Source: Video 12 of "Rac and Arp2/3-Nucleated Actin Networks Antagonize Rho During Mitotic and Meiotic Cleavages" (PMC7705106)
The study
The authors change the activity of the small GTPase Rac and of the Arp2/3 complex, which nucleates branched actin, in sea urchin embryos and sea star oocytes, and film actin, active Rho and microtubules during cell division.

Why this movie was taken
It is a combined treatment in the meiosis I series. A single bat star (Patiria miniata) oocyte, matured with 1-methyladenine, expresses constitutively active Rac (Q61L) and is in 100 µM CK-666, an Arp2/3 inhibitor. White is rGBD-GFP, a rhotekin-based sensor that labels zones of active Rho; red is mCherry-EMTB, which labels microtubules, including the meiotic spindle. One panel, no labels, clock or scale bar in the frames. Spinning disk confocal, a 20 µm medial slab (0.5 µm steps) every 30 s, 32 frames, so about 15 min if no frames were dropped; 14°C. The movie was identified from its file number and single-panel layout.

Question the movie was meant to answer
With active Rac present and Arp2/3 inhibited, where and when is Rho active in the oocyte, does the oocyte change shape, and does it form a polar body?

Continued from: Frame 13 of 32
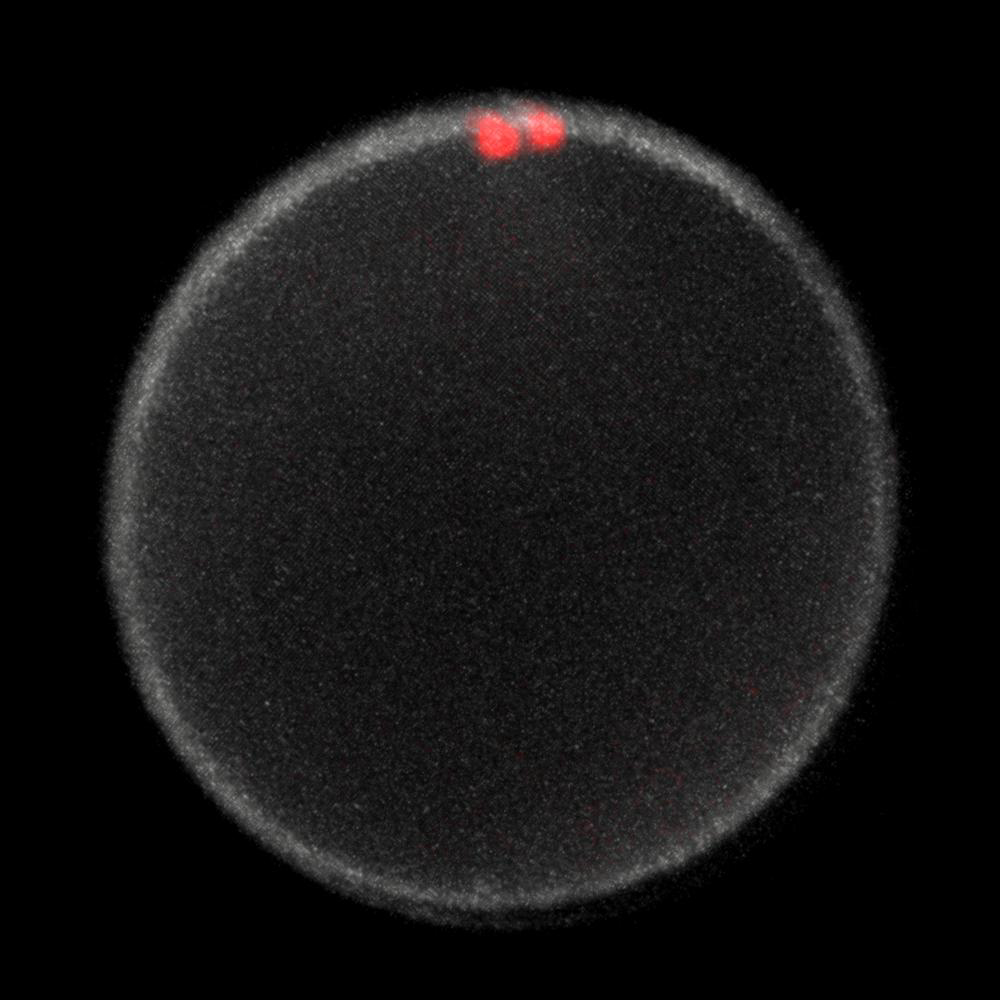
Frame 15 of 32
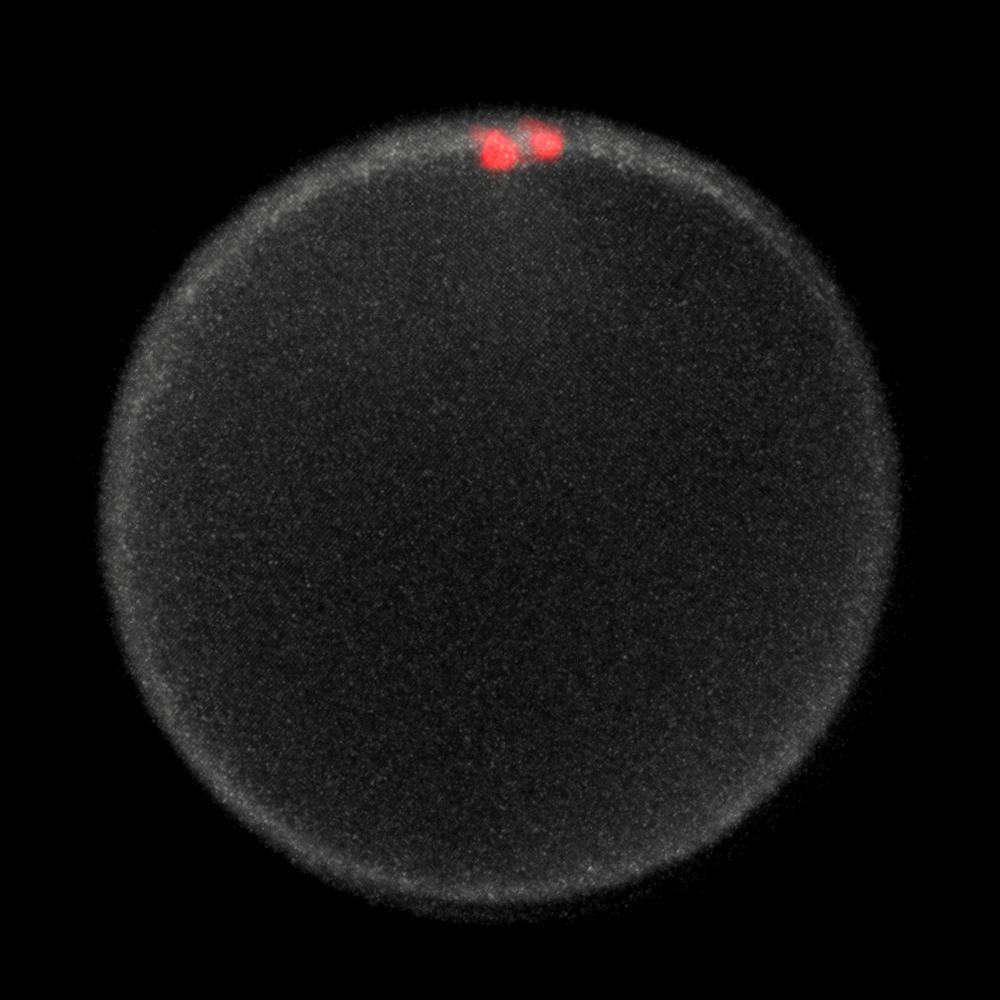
Rho's wave is running out at the animal pole without gathering into a ring. Over about a minute rGBD fades along both flanks and the vegetal rim to a soft, dim band, and the shoulders of the spindle weaken too. The deep cytoplasm keeps brightening meanwhile, so release of sensor from the cortex explains the loss better than bleaching. Each stretch of cortex has been active for roughly 4 min, against about 3 min in the paper's untreated and CK-666-alone oocytes, a modest difference between single cells.

The animal cap keeps flattening, carrying the spindle inward, while the equator barely widens. Because this continues steadily in the same direction, I now trust it as a real shape change, probably lingering contractility in the animal cap pressing against a relaxing vegetal half.

The two EMTB lobes shrink but stay equally far apart, each with a faint extension toward the surface. These could be microtubules reaching the cortex, or half-spindle parts at another depth. The rGBD spot between them has started to fade but is still the brightest part of the cortex. No polar body bulges out.

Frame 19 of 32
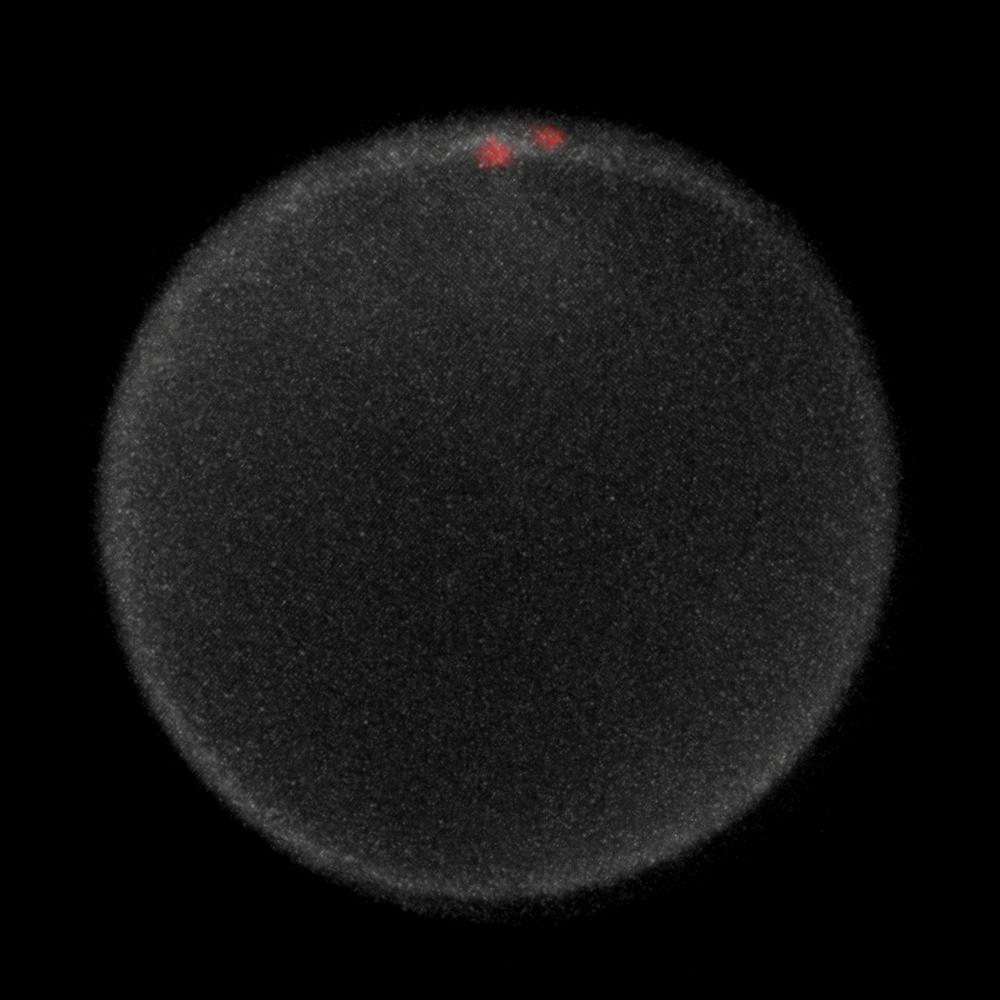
The oocyte's half-spindles are losing microtubules as cortical Rho runs down. Over about two minutes both EMTB lobes shrink and dim to roughly a quarter of their signal, the outer one fading first and the deeper one holding on until the last minute. This unequal, late loss fits telophase microtubule disassembly better than steady bleaching alone, although movement toward the edge of the slab could contribute.

The lobes also end about a fifth farther apart, mostly in the last 30 s, with one nearer the surface than the other. The spindle axis is therefore a little more oblique than I described, which could be late anaphase elongation or a shift of centre as the lobes shrink.

rGBD falls to a diffuse rim, and the spindle's shoulders barely stand out. The spot between the lobes fades to about two thirds of its earlier level but remains slightly brighter than its surroundings, possibly weak midzone Rho, and no ring gathers. In the untreated companion oocyte, by contrast, the polar ring condenses and closes directly as its wave fades. Here the wave fades without cytokinesis following at once. The animal cap flattens only marginally more and then stops, as expected when contractility is spent, and no polar body bulges out.

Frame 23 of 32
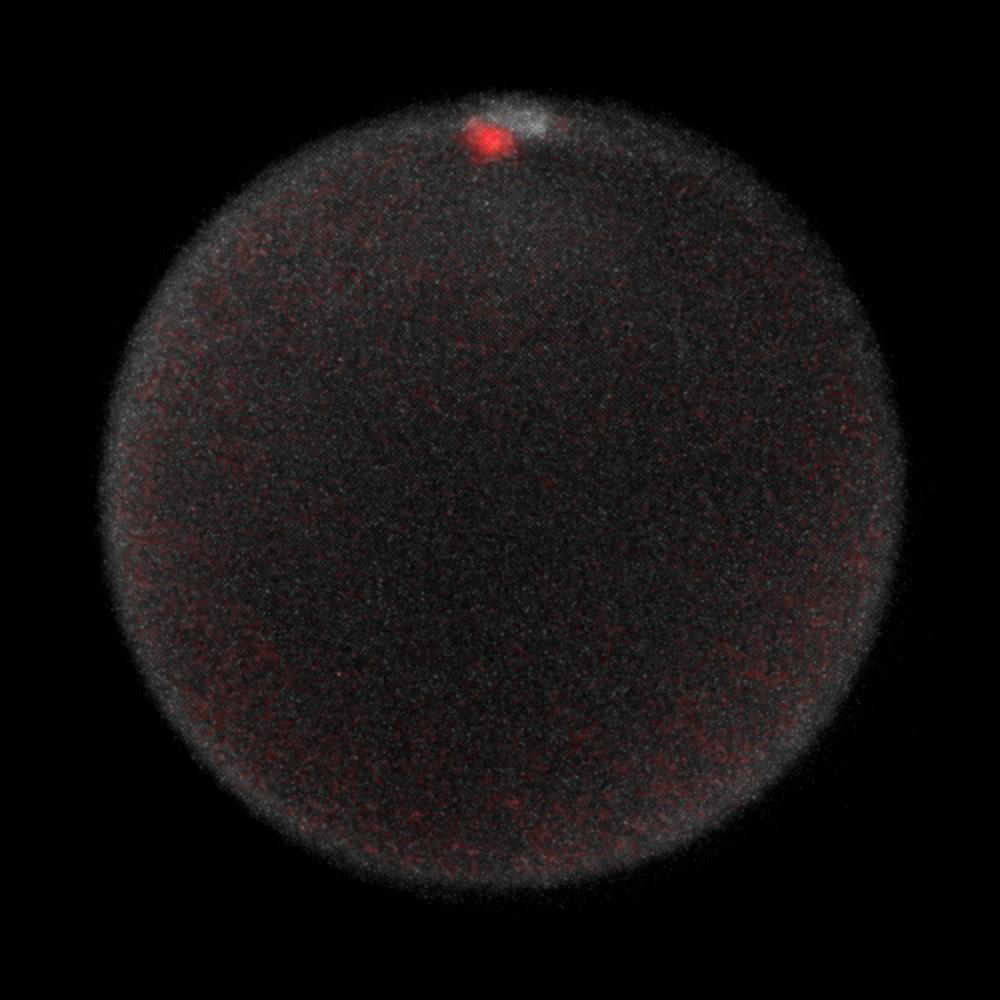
Rho is now concentrating at the animal surface between the two half-spindles, while the rest of the cortex is quiet. Over two minutes, the faint rGBD there holds steady at first, then stands out sharply in the last 30 s as a compact patch just outside and beside the deeper EMTB lobe. The rim does not brighten with it, so a simple brightness increase cannot explain the patch, though a small focus shift could exaggerate it. Its place, where the earlier spot had faded, suggests a late cytokinetic zone driven by midzone Ect2, but it looks like a patch rather than a ring. The oocyte is therefore still attempting cytokinesis, some minutes after the cortical wave.

The half-spindles keep losing microtubules through most of this time, and their centres end somewhat farther apart, consistent with continuing late anaphase or telophase. The deeper lobe's sudden brightening comes with EMTB speckle throughout the cytoplasm yet spares the outer lobe, so it is probably one over-bright optical section rather than new microtubules. The outer lobe is barely visible but not gone.

The oocyte shifts as a whole without clear deformation, and no distinct polar body has formed.

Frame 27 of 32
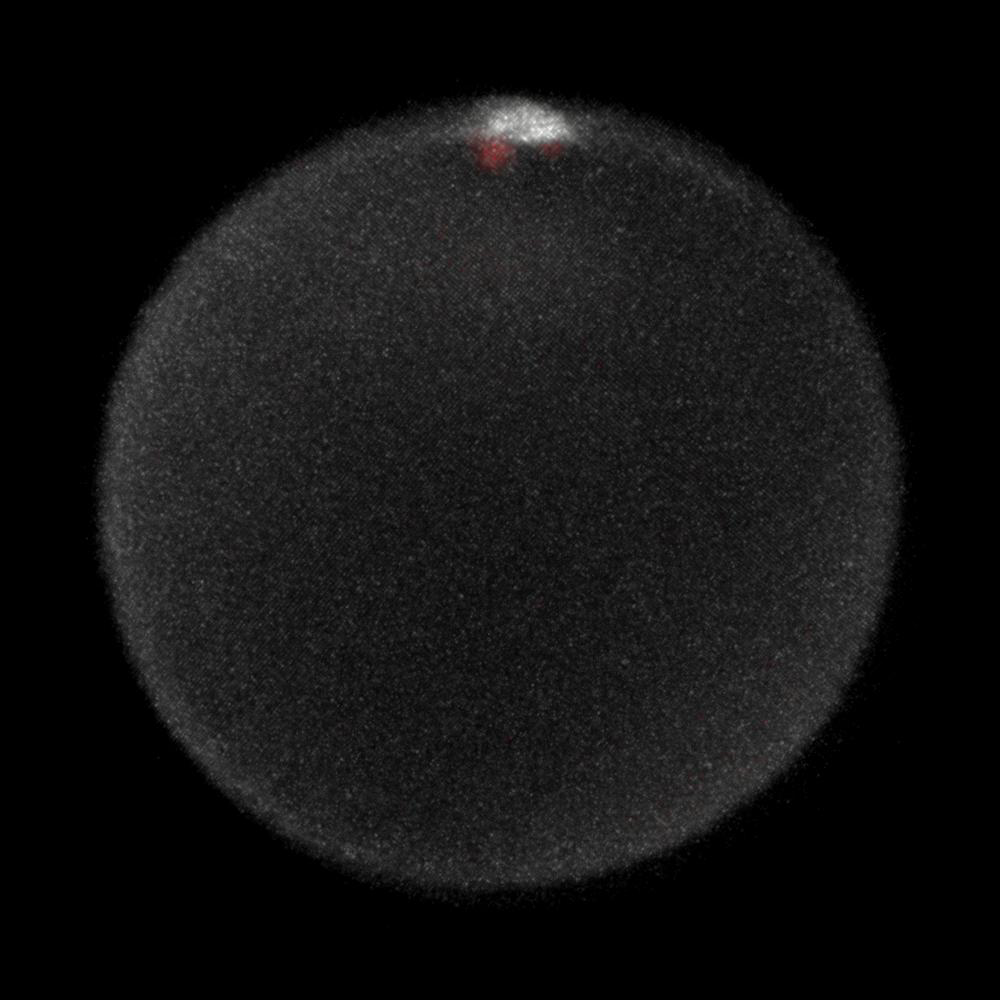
The oocyte is building a strong, confined Rho zone at the animal pole, while the rest of its cortex stays quiet. rGBD in the patch brightens sharply over the first minute, then spreads sideways into a lens about a tenth of the oocyte's diameter wide that covers both half-spindles. The rim does not brighten with it, so Rho activation is local, probably sustained by Ect2 at the spindle midzone and by Rho's own positive feedback. Active Rac clearly does not prevent this zone here. However, in the companion movie of active Rac alone, which shows no cortical wave, a smaller focus of Rho still forms between the half-spindles. The zone by itself therefore does not show that Rac needs Arp2/3; its greater width and cortical position are what differ. A ring seen side-on through the slab could also look like a lens.

The EMTB lobes now lie side by side on the inner edge of the patch, a little deeper than before. The deeper lobe regains some signal, and the other, lost from view partway through, reappears at the end, perhaps because microtubules are regrowing or because it moved out of the slab and back. Neither lobe sits outside the zone, and no polar body clearly bulges out.

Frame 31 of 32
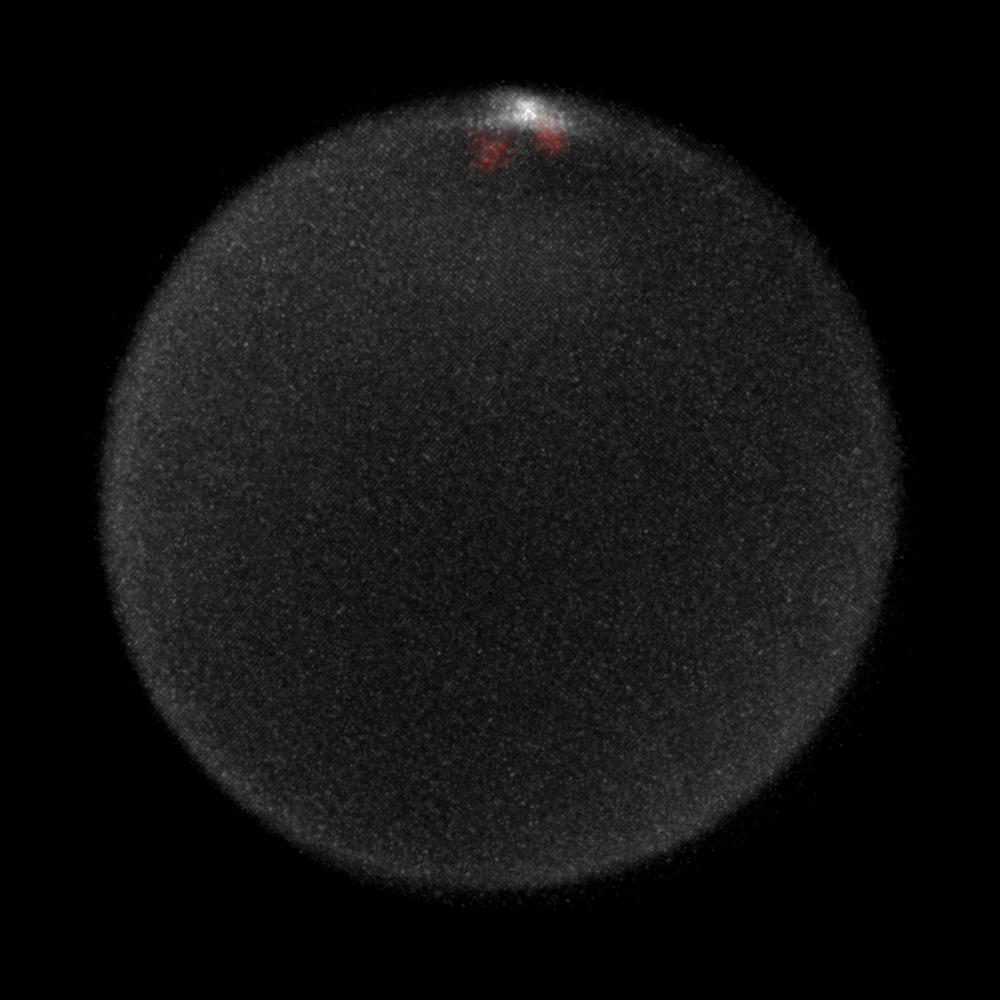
The oocyte's animal-pole Rho zone is now contracting toward its centre and weakening at its edges. Over about two minutes, rGBD changes from a broad lens to a small focus of undiminished brightness with faint shoulders, mostly in the last minute, and its width drops by about a quarter to a third. The inner edge retreats fastest, so the remaining active Rho lies closer to the surface. A closing contractile ring could do this, but no ring or ingressing furrow is visible, so Rho may simply be switching off from the zone's margins inward, for example as actin-recruited RhoGAPs act there.

The animal surface rises very slightly over the focus, perhaps a slight bulge or relaxation of the earlier flattening. Both half-spindles persist beneath the zone at nearly the same spacing. The second lobe's brief flare comes with EMTB speckle in the cytoplasm but not with any brightening of its partner, so it is probably one over-bright optical section. Apart from that flare its signal still grows to match its partner's, perhaps by microtubule regrowth. With neither lobe outside the zone, no polar body has clearly formed, although closure after the recording remains possible.

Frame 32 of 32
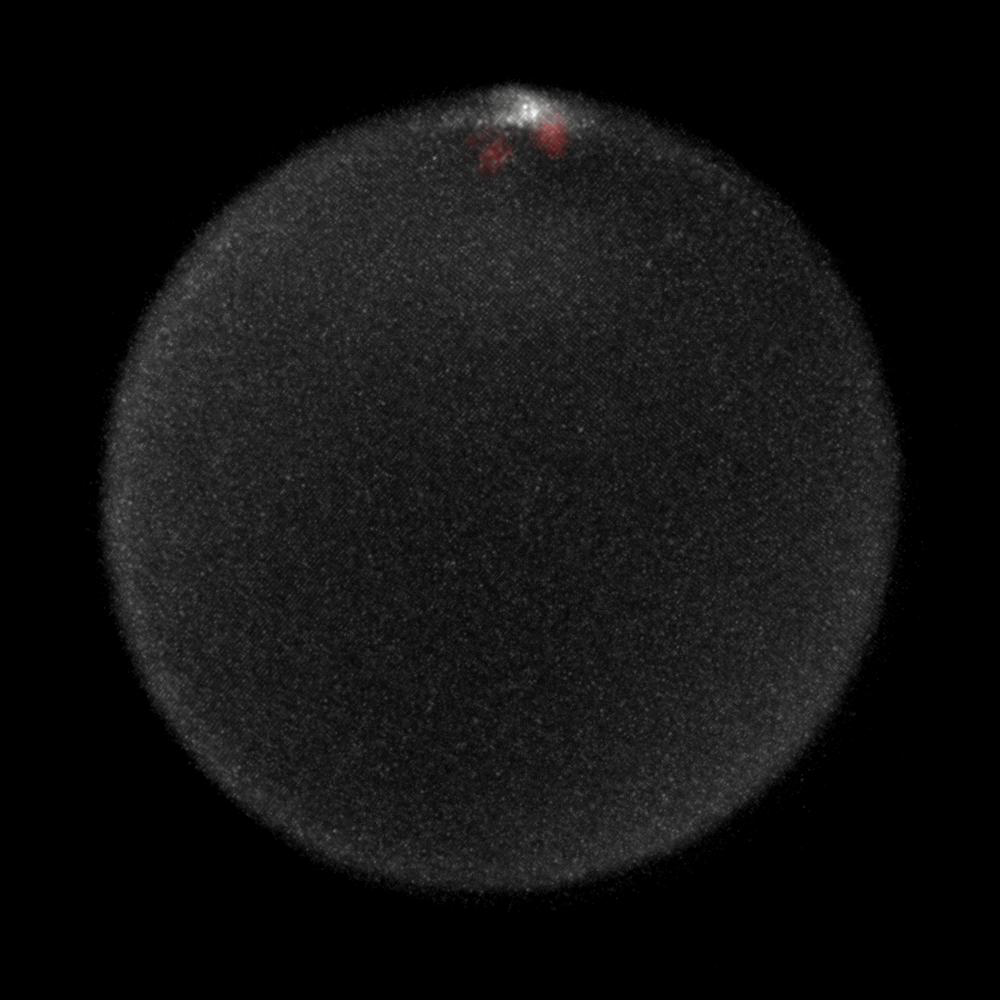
The oocyte is just starting to rise to a blunt point at its animal pole, with Rho activity still confined there, but it has not pinched off a polar body. Over the last 30 s the surface over the rGBD focus lifts slightly while the shoulder beside it flattens, continuing the slight bulge I suspected; in all it amounts to less than 2% of the oocyte's radius. Local contraction may be pushing cytoplasm outward, though a small shift of the oocyte in the slab could contribute. The focus keeps narrowing a little and is slightly softer, so closure or fading is still under way when the recording ends.

The outer half-spindle moves up with the surface to the focus's inner edge while its partner stays deeper, tilting the axis a little. Neither lies outside the zone.

So Rho completes a broad vegetal-to-animal wave and later forms a strong animal-pole zone despite active Rac. The wave is the telling part: the companion oocyte with active Rac alone shows none, consistent with Rac needing Arp2/3 to restrain Rho, whereas a smaller midzone focus forms there too. The oocyte changes shape only modestly, and whether a polar body forms later remains open.

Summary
In a maturing oocyte, active Rho recruits actomyosin contractility, first in a wave across the cortex and then beside the spindle to extrude the polar body. Here Rho turns on at the vegetal cortex by about 1 min (frame 3) and covers nearly all of it by 2.5 min (frame 6). It then shuts down from the vegetal side, each region staying active for about 4 min, and lasts longest around the animal pole at about 6 min (frame 13), where a spot of Rho also lights up between the half-spindles. Sensor returns to the cytoplasm as the cortex dims, so this is shutdown rather than bleaching.

The oocyte lengthens along the animal-vegetal axis and narrows at the equator as the wave spreads, ending about 7% longer than wide. It is nearly round again by about 7.5 min (frame 16), as expected if cortical tension rose and fell. Meanwhile the single EMTB mass resolves into two side-by-side lobes, probably anaphase half-spindles, which move apart and lose microtubules.

After several minutes of weak Rho activity, a compact zone appears at the animal surface at about 11 min (frame 23), strengthens by 13 min, then narrows to a focus. By 15.5 min (frame 32) the surface there rises bluntly, without pinching off.

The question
The movie answers this partly. Where and when Rho is active is clear: a broad vegetal-to-animal wave (frames 3–13), then a confined animal-pole zone (frames 23–32). The oocyte does change shape, modestly and reversibly (frames 1, 6, 16), with no distinct travelling constriction; a DMSO oocyte in a companion movie reaches about 20% longer than wide. No completed polar body is visible: at frame 32 both half-spindles lie beneath the Rho focus, under only a slight bulge. Later extrusion, or a ring hidden by the projection, remains possible.

The companion movies sharpen the reading. With active Rac alone, no cortical wave passes, and only a smaller focus of Rho forms between the half-spindles. With CK-666 alone, a strong wave runs from vegetal to animal pole with almost no change in outline. The return of the wave here is therefore consistent with Rac suppressing Rho through Arp2/3, but the late focus is not specific to the combination. These are single oocytes, so counts of each treatment are still needed.

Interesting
First, Rho acts in two episodes separated by a lull, so the wave does not simply condense into the polar zone. In the untreated oocyte of a companion movie, the polar ring closes directly as the wave fades. The two episodes may have different triggers: a global Cdk1 decline, then midzone Ect2. A weak spot persists between the half-spindles during the lull, so the zone could also be a revival of the earlier midzone signal. I am confident of the timing, less so of the cause. Imaging Ect2 and a Cdk1 reporter together, or severing the midzone by laser before 11 min, would test it.

Second, the late zone looks like a cap over two side-by-side half-spindles, with neither pole outside it. The spindle points outward in the companion DMSO and active-Rac-alone oocytes, but lies along the surface with CK-666 alone and with Q61L/F37A Rac. Losing Arp2/3 function could therefore upset spindle anchoring or rotation and hinder extrusion even when Rho recovers. My confidence is moderate, because projection can hide a ring and distort the axis. Imaging the animal pole end-on with labelled chromosomes and centrosomes, in treated and control oocytes, would settle it.

Third, the wave's rear trails its front by minutes, leaving most of the cortex active at once. The untreated and CK-666-alone oocytes keep most of their cortex active for about 3 min against about 4 min here, so breadth is largely normal and any extra is small. Partly depleting F-actin does broaden Rho waves in sea star oocytes (PMC9206115), so weakened actin feedback could contribute. Comparing activation and shutdown times in many oocytes across CK-666 doses, then adding a formin inhibitor, would test it.

